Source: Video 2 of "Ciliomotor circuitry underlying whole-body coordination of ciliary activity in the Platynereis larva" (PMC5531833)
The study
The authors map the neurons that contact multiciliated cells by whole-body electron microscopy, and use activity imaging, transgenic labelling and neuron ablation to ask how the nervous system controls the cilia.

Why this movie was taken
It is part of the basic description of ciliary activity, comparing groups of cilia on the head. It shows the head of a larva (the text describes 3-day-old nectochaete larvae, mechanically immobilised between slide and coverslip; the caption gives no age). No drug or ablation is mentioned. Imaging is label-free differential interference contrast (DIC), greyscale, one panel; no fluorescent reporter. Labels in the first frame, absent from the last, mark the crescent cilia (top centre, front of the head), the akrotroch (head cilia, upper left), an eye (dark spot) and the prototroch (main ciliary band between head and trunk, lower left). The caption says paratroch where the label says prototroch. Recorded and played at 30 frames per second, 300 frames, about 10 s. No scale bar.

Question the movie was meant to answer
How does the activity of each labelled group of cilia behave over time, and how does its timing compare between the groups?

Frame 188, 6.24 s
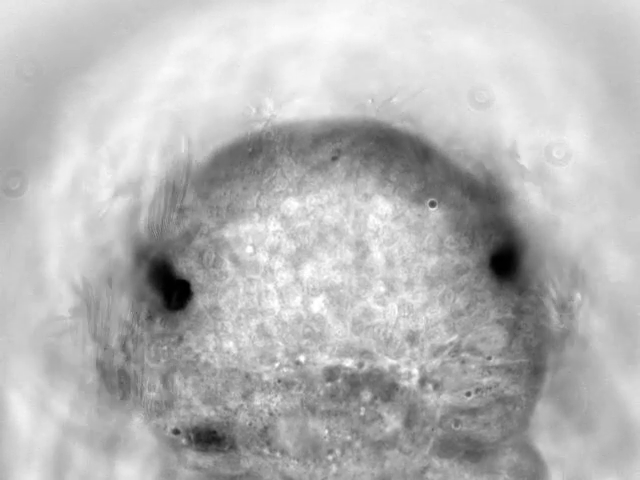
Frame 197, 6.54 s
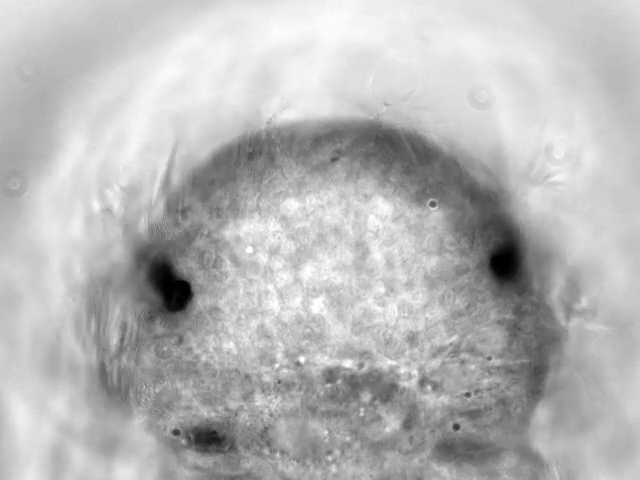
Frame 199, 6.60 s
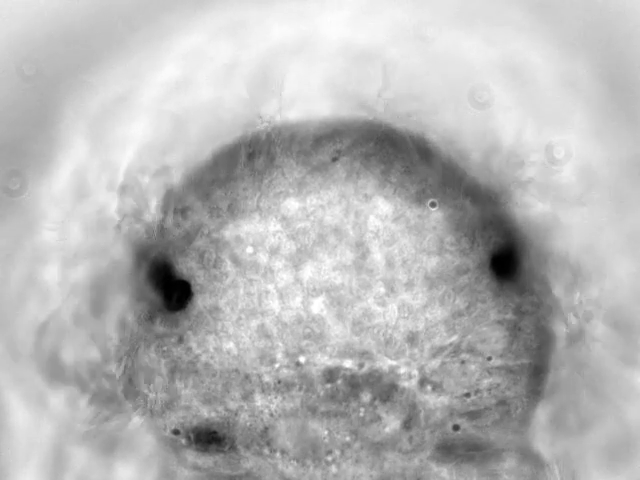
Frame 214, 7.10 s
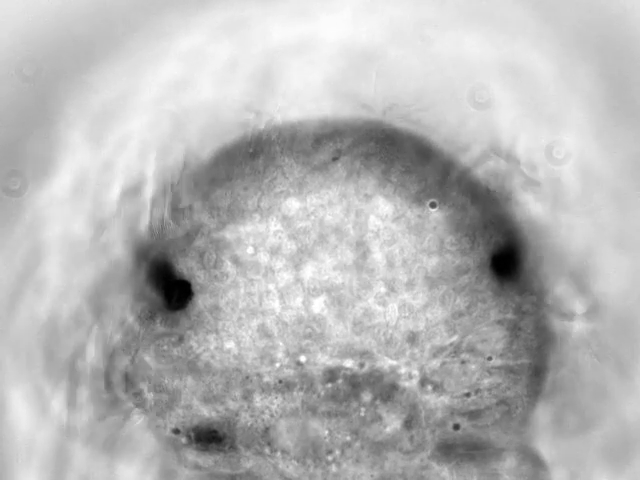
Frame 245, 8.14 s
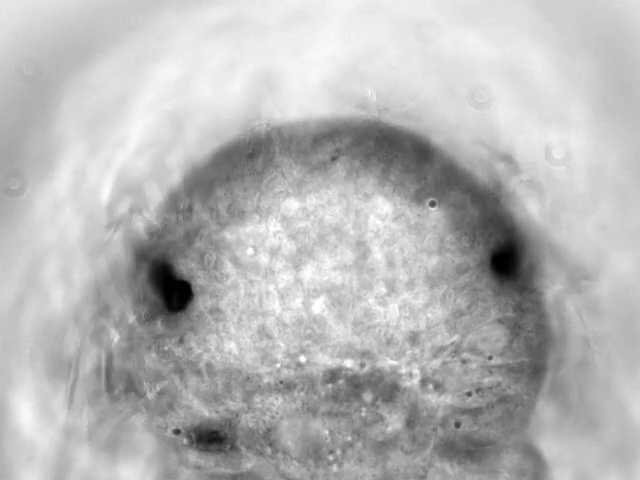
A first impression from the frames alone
The crescent resumes quickly when the bands pause but takes about a second to stop when they run. In the frame-by-frame notes, the crescent slows during the 0.7 s run, is back at full pace within the roughly 0.2 s pause of the bands (6.27-6.43 s), then needs about 1 s of the next run before it is largely held (7.5-8.1 s). Alternation of crescent and body cilia is already described for this larva. The unequal speed of the two transitions is not explained by the background. It suggests that the crescent's drive is fast while its silencing is slow, for example because excitation decays or an inhibitory modulator builds up, rather than a symmetric two-way switch. The mechanism is inference and rests on one short pause and one long run.

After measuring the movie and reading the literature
Head crescent cilia quieten late during swimming strokes
In one recording of a marine worm larva, the small cilia at the tip of the head kept beating for nearly a second after the swimming cilia started again and then partly held still, but the recording does not show that they restart faster than they stop.

The fast-restart, slow-stop contrast that prompted this check is not supported, and the tests that could establish it (many cycles, faster imaging, crescent calcium) cannot be run on these movies. What remains is a delayed, partial quietening in one larva: two of two tufts, in the only long run.

The larva holds its swimming cilia for about five seconds and then starts them in stages: a brief beat, a 0.7 s run, a 0.2 s pause, and a run to the end. The crescent cilia, on a single cell at the front of the head, beat throughout the arrest.

Two things count against the asymmetry. First, the crescent had not stopped when the pause came: the left tuft was about a quarter down and the right not clearly down, so there was no restart from rest to time. Second, the left tuft rose into the pause and fell in the first quarter second of the next run by similar amounts. In the right tuft the rebound is marginal and vanishes after correcting for image contrast.

The late quietening is real. At frames 225-243, motion divided by contrast is below every arrest value in all four boxes, and cilia are visibly held. In three of the four boxes the drop is best placed at frames 222-227, nearly a second after the bands restarted. It looks at least as much like a step as a slow decline, and part of the earlier left decline may be optical, since contrast there fell below the arrest range. The stop is partial, and activity partly returns at frames 244-260 while the bands keep beating.

The cause is untested. The paper shows that Loop neurons, active with the band arrests, are the only synaptic input to this cell, and says its calcium rises with that of the other ciliated cells. Prototroch calcium takes seconds to fall after an arrest. A crescent that follows calcium level would therefore overrun the arrest without any separate inhibitory signal. This is inference, and the partial return counts against it. Irregular holds in a sparse tuft are a close rival: the paper itself calls these cilia irregular, and one run cannot separate the two. Flow from the bands could cause the left tuft's quick dip.

The paper already says that the crescent beats during arrests and stops after the locomotor cilia resume, citing this movie. It plots no crescent time course in the figures opened (1, 2, 5, 7, 9). Left as new are one delay, its partial extent and its partial reversal, which is a small addition to a reported fact.

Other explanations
1. Intermittent beating of a sparse tuft, with more holds during runs. About 33%. For: partial return at about 244-260, left and right differ in the first run and after 260, the paper calls these cilia irregular. Against: in 120 arrest frames no comparable hold occurred, and both tufts dropped at about the same time. With one run a coincidence in timing with the run cannot be excluded.

2. Flow or load from the bands. About 12%. For: the left tuft dips and rebounds almost at once with the bands. Against: the right tuft does not dip in the first run; band motion is steady when the late drop occurs.

3. Inhibitory or serotonergic build-up (first reader). About 5%. Against: no synapse other than Loop on this cell; diffuse signalling not excluded.

4. Defocus, pose change or 30 fps sampling. About 5% for the late drop, more for the early left decline, where contrast falls below range. Late drop survives division by contrast, and cilia are visibly held. True beat frequency cannot be measured at 30 fps.

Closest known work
PMC5531833 (opened, source): nearest; same movie; states that the crescent stops after the bands resume. Left over: the delay (about 0.8-1 s, one run), that the stop is partial, and that it partly reverses.
PMC5498132 (opened by keyword, Insight): crescent beats alternately to body cilia, only Loop input; no kinetics.
PMC7017327 (opened by keyword, review): rising calcium closes band cilia, falling calcium frees them; keyword 'crescent' gave no passage on it.
PMC12387772 (opened by keyword): no match for 'crescent'.
PMC11412693 (opened by keyword): nothing on crescent timing.

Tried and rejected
Fast-restart, slow-stop asymmetry (rise and early fall about equal). Smooth decay of crescent motion (step at least as good as a line or exponential in all 4 boxes). Defocus as cause of the late drop, though not of the early left decline. Flow contamination of the boxes (water between tufts flat). Frame-by-frame anticorrelation of crescent and bands in the last run (rho about 0 after frame 200). Video 3 for more cycles.

